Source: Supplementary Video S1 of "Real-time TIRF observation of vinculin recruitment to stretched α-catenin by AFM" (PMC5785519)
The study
The authors combine atomic force microscopy (AFM) with total internal reflection fluorescence (TIRF) to pull on purified mouse αE-catenin fragments (M1-M3 domain, residues 276–634) fixed to a coverslip, while imaging full-length vinculin in the surrounding solution. There are no cells.

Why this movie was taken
It belongs to the simultaneous force and fluorescence measurements, in recordings where the force curve indicated that α-catenin had been extended. Green is Alexa Fluor 488 on vinculin (10 nM), excited only within about 150 nm of the coverslip. The AFM tip approaches, waits, rises 40 nm, holds, then retracts; the tip is not labelled. Three square panels are shown side by side without labels; they are probably separate recordings, each the 15 × 15 camera-pixel region around the tip, but this is not stated. Exposure 50 ms, about 14.76 frames/s; the printed clock runs from 0 to 5 s. No scale bar.

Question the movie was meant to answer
Does vinculin fluorescence at the tip position change during the AFM pulling cycle, and if so when and for how long?

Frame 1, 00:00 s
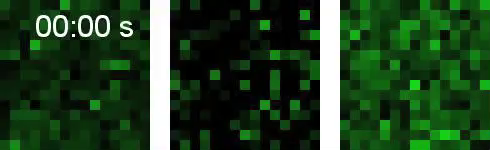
ΑE-catenin links cadherin to actin at cell-cell junctions and acts there as a force sensor. Its M1 domain holds a vinculin-binding helix buried in a folded bundle, and M2 and M3 help keep it closed. Other work shows that a few piconewtons of actomyosin pull open M1, so that vinculin's head can bind the exposed helix and add a second link to actin. Full-length vinculin is itself held closed by its head-tail contact, so whether stretched α-catenin alone can capture it is a real question. Here the AFM tip takes the place of actomyosin, stretching M1-M3 anchored to the glass while labelled vinculin diffuses past.

At this moment no vinculin is recognisably held at the tip in any of the three recordings. Bright pixels are isolated and scattered, whereas a bound molecule should probably form a compact spot spanning neighbouring pixels and persist between frames. Free vinculin crosses the thin illuminated layer far faster than the 50 ms exposure, so it adds only diffuse background, mixed with camera noise. The third recording is brighter throughout, not at its centre, which suggests higher background or different display scaling rather than binding. The frame does not reveal the tip's height or whether α-catenin is already under load.

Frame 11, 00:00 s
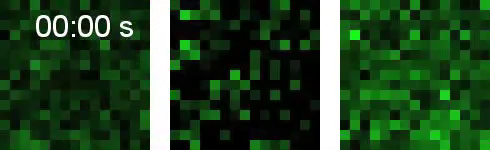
Vinculin still has not been captured at the tip in any of the three recordings. Over this interval of less than a second, brighter pixels near the centre change position from frame to frame, and none builds into a compact spot that stays. A bound vinculin would hold its dye within the illuminated layer for exposure after exposure, so this flicker fits camera noise plus vinculin passing through. Two weaker sources do stay put: a patch well away from the centre in the third recording, and a fainter one at the edge of the first. Both flicker in brightness but keep their places. They may be vinculin stuck to the glass or uneven background, and they are not evidence of binding under the tip.

The absence of binding does not show that M1 is closed. At 10 nM, roughly one vinculin in twenty snapshots would occupy a diffraction-sized spot of this layer, and few encounters would be productive. Even an exposed helix could therefore probably stay empty this long. These frames serve as the baseline for any later capture.

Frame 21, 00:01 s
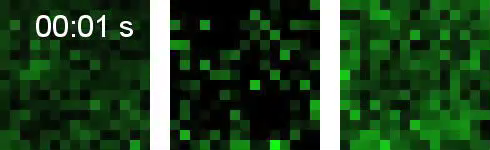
Vinculin remains uncaptured at the tip through about the first 1.4 s, so the system is still at baseline in all three recordings. In the middle one, a few pixels near the centre brighten together, but they are gone by the next exposure. A captured vinculin should last longer, so noise or a passing molecule explains this better. In the first recording, a small off-centre cluster appears only at the end and cannot yet be told from flicker. The third keeps its patch of signal away from the centre, flickering but fixed in place, more like uneven background or vinculin stuck to the glass than a molecule on α-catenin under the tip.

Tip height probably does not hide binding. A 40 nm rise keeps stretched M1-M3 well inside the roughly 150 nm illuminated layer, so a vinculin on its exposed helix should lose only part of its signal. Either α-catenin is not yet extended, or its open site is still empty; fluorescence alone cannot separate these.

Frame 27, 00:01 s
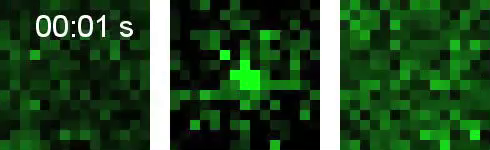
In the middle recording, a vinculin has probably just arrived and stopped at the tip position. A compact spot spanning several adjoining pixels at the centre appears within a single exposure, with no build-up before it, and is far brighter than the earlier flicker. Such a step is expected when one dye-carrying molecule halts in the illuminated layer, whereas a freely diffusing one would smear its light. If α-catenin is stretched here, vinculin's head may have docked on the exposed M1 helix. However, the spot has lasted only one exposure, so a brief stop on the glass or tip remains possible, and the frames do not show the force.

The other two recordings show no capture at the tip. The off-centre cluster in the first has faded, so it was probably flicker. In the third, the patch far from the centre brightens and dims in its usual place, so its source has not changed.

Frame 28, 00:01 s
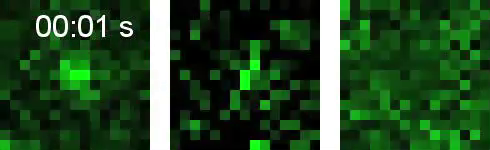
A vinculin has probably now stopped at the tip in the first recording too, and the one in the middle recording still seems to be held. In the first, a compact spot of adjoining bright pixels appears near the centre, where there was only scattered noise before. In the middle, signal remains at the same central position, but is weaker and covers fewer pixels. Persistence there favours a held molecule over a passing one, as expected if vinculin's head grips an M1 helix exposed by stretching. The weakening could be photon noise, loss of one of several dyes, or the start of release.

Arrivals at the tip position in two recordings within a short time make random sticking to glass less likely. If the clocks are aligned to the pulling cycle, which is not stated, the stretch may have opened both sites. The third recording shows no capture, so α-catenin there is either unopened or open but still empty.

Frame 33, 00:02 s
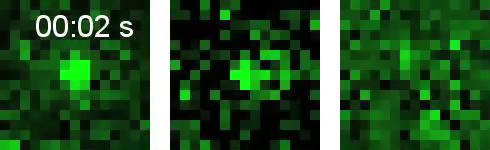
Vinculin now appears to be held at the tip in the first and middle recordings. A compact central spot persists in both through every exposure of about a third of a second, while the surrounding pixels keep flickering. A free molecule would leave this thin layer within about a millisecond, so something must be retaining it. The likeliest anchor is the M1 helix of stretched α-catenin gripping vinculin's head, although sticking to the tip or glass is not excluded.

In the first recording, the spot brightens over the first few exposures and then stays strong. The initial exposure may have caught only part of the arrival, or a second vinculin may have joined; saturated display prevents counting. In the middle one, the signal dips and recovers in place, so the earlier weakening was probably noise or dye blinking, not the start of release.

The third recording still shows no sustained central spot, so no capture is evident there.

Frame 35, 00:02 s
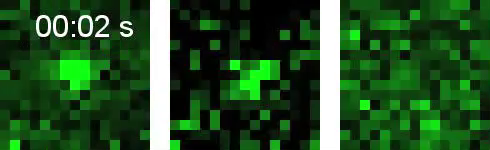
Vinculin stays held at the tip in the first and middle recordings, with no sign of release over this roughly 0.14 s. Both molecules have now been retained for about half a second, far longer than a chance encounter by diffusion. That fits a specific dock such as vinculin's head on the M1 helix. On stretched talin, whose exposed helices grip vinculin in the same way, full-length vinculin at low force lets go over many seconds (PMC10354202).

In the first recording, the spot dims slightly and recovers in place, so vinculin probably remains bound throughout. In the middle one, the signal breaks up and shifts by about a pixel while staying central. Few photons from a dimmer molecule explain this better than unbinding and rebinding.

The third recording still shows no capture at the tip, but its weak patch away from the centre is still in the same place. Vinculin loosely stuck to the glass, or uneven background, could produce it. Persistence alone therefore does not prove stretch-dependent binding; position at the tip and timing matter too.

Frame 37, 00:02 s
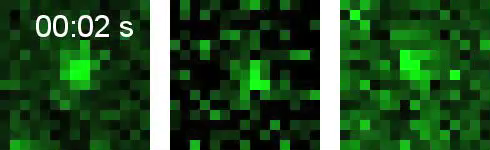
A vinculin has probably now stopped at the tip in the third recording as well. A compact group of adjoining bright pixels appears near its centre in one exposure, where the exposure before showed only background. Its position, well apart from the recurring weak patch, fits α-catenin under the tip better than loose sticking elsewhere on the glass. It still needs to persist before I would call it held.

Vinculin remains at the tip in the other two recordings, now for at least about 0.6 s. Both spots vary in brightness and the middle one ends smaller, but this is within their earlier flicker and does not show release.

If the clocks are aligned to the pulling cycle, the third arrival lags the others by roughly 0.6 to 0.7 s. That would fit an exposed M1 helix waiting for a chance encounter. At 10 nM, typical protein on-rates predict many seconds of waiting at a single site, so several open α-catenins under the tip, or selection of successful recordings, may explain these quick captures.

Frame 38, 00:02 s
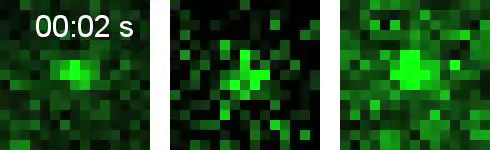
Vinculin now appears to be held at the tip in the third recording too. The central spot seen at its arrival is still in place, and is now larger and brighter, which makes a chance passage unlikely. The first exposure may have caught only part of the arrival, as suggested for the first recording. A second vinculin is possible, but each M1 domain offers one binding helix, so it would probably need another opened α-catenin or sticking nearby.

The other two vinculins remain in place. The first spot is smaller and dimmer, while the middle one is broader and patchy. Both changes resemble their earlier flicker, so neither shows release or a new arrival.

All three tip positions are therefore occupied at once. If the anchor is M1, stretched α-catenin can capture full-length vinculin with no other protein present. Whether vinculin's head-tail contact has opened fully cannot be read from this fluorescence, because the dye reports location, not conformation.

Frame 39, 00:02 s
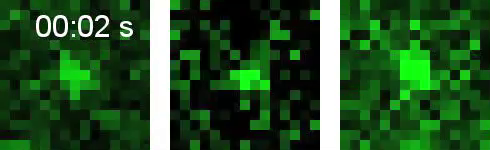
Vinculin stays held at the tip in all three recordings, and none shows release or a clear new arrival. In the third, the central spot is still strong and in place, so this latest capture now looks like retention rather than a brief touch. The middle vinculin's signal gathers into a tighter group after looking patchy, and the first stays modest but distinct from its surroundings. These changes match the earlier flicker of a few photons per exposure.

If M1 is the anchor, the bound vinculin head probably also stops the exposed helix from folding back into its bundle. In an earlier AFM study of an M1-M3 fragment with its M1 lock weakened by mutation, bound full-length vinculin made the fragment harder to unfold (PMC4843013). Testing stabilisation here would require seeing whether the signal outlasts the pull, and the frames do not show the force.

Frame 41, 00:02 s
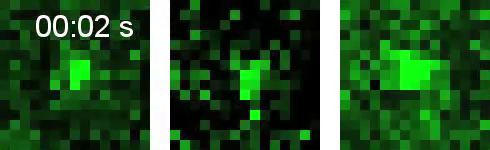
Vinculin remains held at the tip in all three recordings, with no release or clear new arrival. In the first, the spot brightens again in place, so part of its recent dimming was reversible and probably reflects few photons or dye blinking. It has not regained its brightest early level, so loss of one of several dyes, or of a second vinculin, is also possible. The middle spot changes outline but stays central, and the third stays strong with a slightly uneven edge, both within their flicker. By now the first two vinculins have been retained for roughly 0.9 s and the third for about 0.3 s.

None of the spots drifts away, which suggests a fixed anchor rather than vinculin sliding over the glass. None disappears either, as a vinculin attached to the tip should if retraction carried it up out of the illuminated layer. Either the tip is still holding, probably keeping α-catenin stretched, or vinculin is anchored on the coverslip side. Behaviour after retraction would help separate these.

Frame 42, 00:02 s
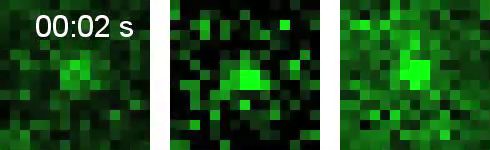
Vinculin is still held in the middle and third recordings, but its hold in the first is now less certain. There, the central signal drops to a faint patch, still above its surroundings and in the same place. A vinculin that let go partway through the 50 ms exposure would leave this kind of partial signal. So would dye blinking, or loss of one of several dyes or of a second vinculin, with one still bound. This spot has dimmed and recovered before, so I would not call it release unless the next exposures stay dark.

The middle vinculin gives a tighter, stronger spot, within its usual flicker. The third spot shrinks but keeps a bright core, so at least one vinculin probably remains docked.

If the clocks are aligned, tip retraction explains this poorly, because the middle spot does not weaken. Independent fluctuations at each site, from the dyes or from unbinding, are more likely.

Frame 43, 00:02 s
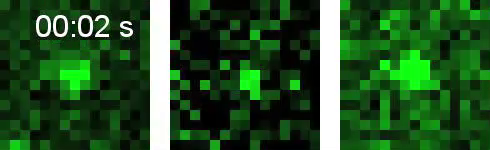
Vinculin remains held at the tip in all three recordings, and the doubt about the first is largely resolved. Its spot returns to its brightness before the dip, in the same place, one exposure later, so the vinculin there probably never left. Replacement by a new molecule is unlikely: at 10 nM, typical protein on-rates make a second capture at one site within about 70 ms improbable, unless several α-catenins are open under the tip. Dye blinking or photon noise explains the dip better, and permanent bleaching of a lone dye is ruled out.

The middle vinculin's spot narrows but stays central, while the third's broadens around the same core. These opposite changes match earlier flicker and show neither release nor a clear new arrival. The first two sites have now stayed occupied for about 1 s and the third for nearly half a second. That favours a slowly releasing dock, probably the exposed M1 helix, although sticking to the surface could last as long.

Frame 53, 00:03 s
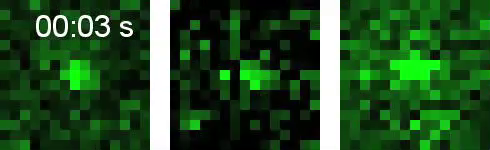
Vinculin stays held at the tip in all three recordings through this 0.7 s, with no lasting release. The first and third keep a bright core in every exposure. The middle vinculin's signal swings between a broad, bright spot and a narrow or patchy one from exposure to exposure, with no trend, as expected from few photons or dye blinking. Its weaker ending repeats earlier dips and is not yet departure. The first spot averages about a fifth below its early level, as if one of several dyes or a second vinculin had been lost, or the vinculin had risen slightly.

The first two sites have now been occupied for about 1.8 s and the third for about 1.1 s. Nearly five seconds of combined occupancy without a loss suggests an average hold of at least a second or so. That is consistent with a slowly releasing dock, but too short to measure it, especially if these recordings were selected. The three signals do not fall together, so nothing here marks retraction or shows whether binding still depends on force.

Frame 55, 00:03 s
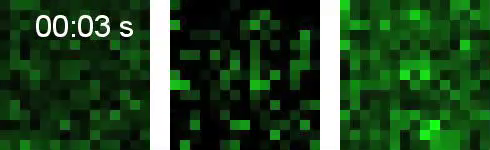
Vinculin has probably left the tip position in all three recordings at once. Every site still held a strong spot one exposure earlier; now the first is at background, while the middle and third keep only a few weaker central pixels, perhaps vinculin that left partway through the exposure. The surrounding background persists, so the laser did not simply go off.

Three independent unbinding, blinking or bleaching events would rarely share one exposure after holds of more than a second. A common trigger is likelier, probably tip retraction in recordings aligned to the pulling cycle. The tip could have carried vinculin out of the illuminated layer, or its pull could have ended the hold. In an earlier AFM study of this fragment the tip rose at 500 nm/s (PMC4843013). At that speed a carried vinculin should dim over several exposures, so this abrupt loss fits release, or a faster retraction, better. Light scattered by the tip could also vanish together, but the staggered arrivals argue against it as the main signal. If retraction was the trigger, it cut these holds short, so their lengths are only minimum values for natural binding. The next exposures must confirm the loss.

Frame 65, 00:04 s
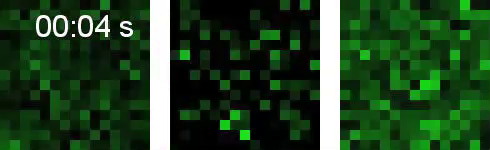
The loss of vinculin from the tip position is now confirmed: no spot re-forms in any of the three recordings for about 0.7 s, far longer than the earlier one-exposure dips. The third keeps at most a trace for one exposure more. Afterwards, scattered pixels near its centre brighten in a few single exposures, the last at the end of this interval. None has lasted into the next exposure so far, so brief touches by vinculin cannot be told from noise.

The weak patches away from the centre, in the third recording and at the edge of the first, persist after the loss. Their sources, whether background or vinculin stuck to the glass, therefore did not respond to whatever emptied the tip position. That strengthens the case that the lost vinculin was tied to the tip or to stretched α-catenin, not merely to the coverslip.

The loss still does not show what gave way. In an earlier AFM study of this fragment both ends were held by non-covalent tags (PMC4843013), so if the same design was used, either anchor could have broken. Vinculin itself may have let go: on stretched talin, its release speeds up with force (PMC10354202). Nor does the empty site prove M1 has refolded, because typical on-rates at 10 nM could leave an open helix unoccupied this long.

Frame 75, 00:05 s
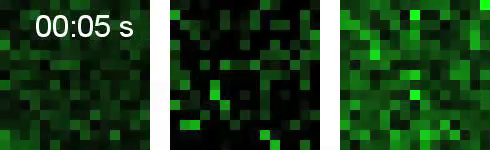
Vinculin has not returned to the tip position in any of the three recordings, which have now stayed empty for about 1.4 s, including this last 0.7 s. The few central pixels that had brightened in the third recording are gone by the next exposure, so they were noise or a passing molecule, not a new capture. The weak patch away from the centre there still comes and goes in brightness, so its source outlasts the event at the tip.

Taken together, vinculin signal appeared at different moments, persisted for a second or more, then vanished together. This fits chance capture on a stretched M1 helix followed by a shared ending, probably retraction. With no force trace or unstretched control here, the movie alone cannot prove stretch-dependent binding. The empty interval is also weak evidence that M1 refolded: α-catenin may have closed, detached or left with the tip, or an open helix may simply remain unoccupied at 10 nM.

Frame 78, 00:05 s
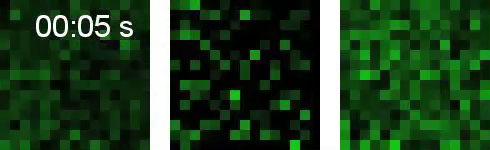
Vinculin does not return to the tip position in any of the three recordings over these last 0.2 s or so. Brighter pixels near the centres change place with every exposure, and none forms a compact spot that stays, so the sites look as they did before the first capture. They have now been empty for about 1.6 s.

The persisting background in the third recording indicates that the illumination is still on, so a newly captured vinculin should be visible. A bleached vinculin still sitting on M1 would look equally dark and would block a replacement, but the simultaneous loss in all three recordings makes bleaching unlikely as the common cause.

The movie therefore ends with a reversible change in vinculin signal at the tip: staggered arrival, retention for more than a second, and shared loss. Whether α-catenin has refolded, detached or stayed open but empty remains unresolved without the force curve.

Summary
ΑE-catenin's M1 domain hides a vinculin-binding helix that, in other work, about 5 pN begins to release (PMC4843013). Here the AFM tip replaces actomyosin, pulling M1-M3 on glass while full-length vinculin diffuses past at 10 nM. Free vinculin crosses the illuminated layer too fast to form a spot, so a lasting spot reports retention. For the first 1.7 s, all three tip positions were at background. Vinculin then probably stopped at the tip in the middle recording and, one exposure later, in the first. It followed in the third at about 2.4 s, 0.6 to 0.7 s after the others. The spots flickered but stayed in place, for about 1.8 to 1.9 s in the first two and 1.2 s in the third. At about 3.7 s all three were lost within about one exposure, and none returned by the end, roughly 1.6 s later. Capture on stretched M1, ended by tip retraction, is the likeliest explanation, but neither force nor retraction is visible.

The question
Yes, vinculin fluorescence at the tip position changes. It is absent at 00:00 and for most of 00:01, appears late in 00:01 in the first and middle recordings and during 00:02 in the third, and disappears from all three late in 00:03. It stays absent through 00:04 and 00:05. The movie answers clearly that signal appears, persists for more than a second and disappears. It answers only partly when this happens in the pulling cycle: the frames carry no force or height trace, and alignment of the clocks is not stated. Retraction is inferred from the shared loss. Without an unstretched control, and with recordings chosen for extended α-catenin, the movie alone cannot show that binding requires stretch. In the paper's other movie, whose conditions are not known to me, central spots also appear or strengthen at different times, but all three remain to the end. A spot at the tip is therefore not by itself proof of this cycle, whereas the shared loss sets the present recordings apart.

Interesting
First, vinculin arrives at different times but is lost together. Arrival may be limited by chance encounter, and loss by the tip's movement. The loss is quicker than lifting at the 500 nm/s used in an earlier AFM study (PMC4843013) would produce, so detachment under force is possible. I am moderately sure of the shared cause, given only three recordings. Varying vinculin concentration, hold time and retraction speed, with force traces aligned, would test this.

Second, capture seems quick for autoinhibited vinculin at 10 nM, where typical on-rates predict many seconds of waiting at one site. Autoinhibition may not be the obstacle: on stretched talin, full-length vinculin binds as fast as its isolated head domain D1 and differs in leaving faster (PMC10354202). Several α-catenins may be open under the tip, vinculin may concentrate near surfaces, or successes may have been selected. Confidence is low. Counting all pulls, including failures, and comparing D1 with full-length protein would help.

Third, spots dim and recover in place, the third grows after arrival, and the first settles about a fifth dimmer after its first half second or so. Dye blinking, few photons or loss of one of several dyes are likeliest; more than one vinculin is possible. Confidence is low because the display saturates. Raw intensities, single-dye vinculin and bleaching-step counts could separate these.

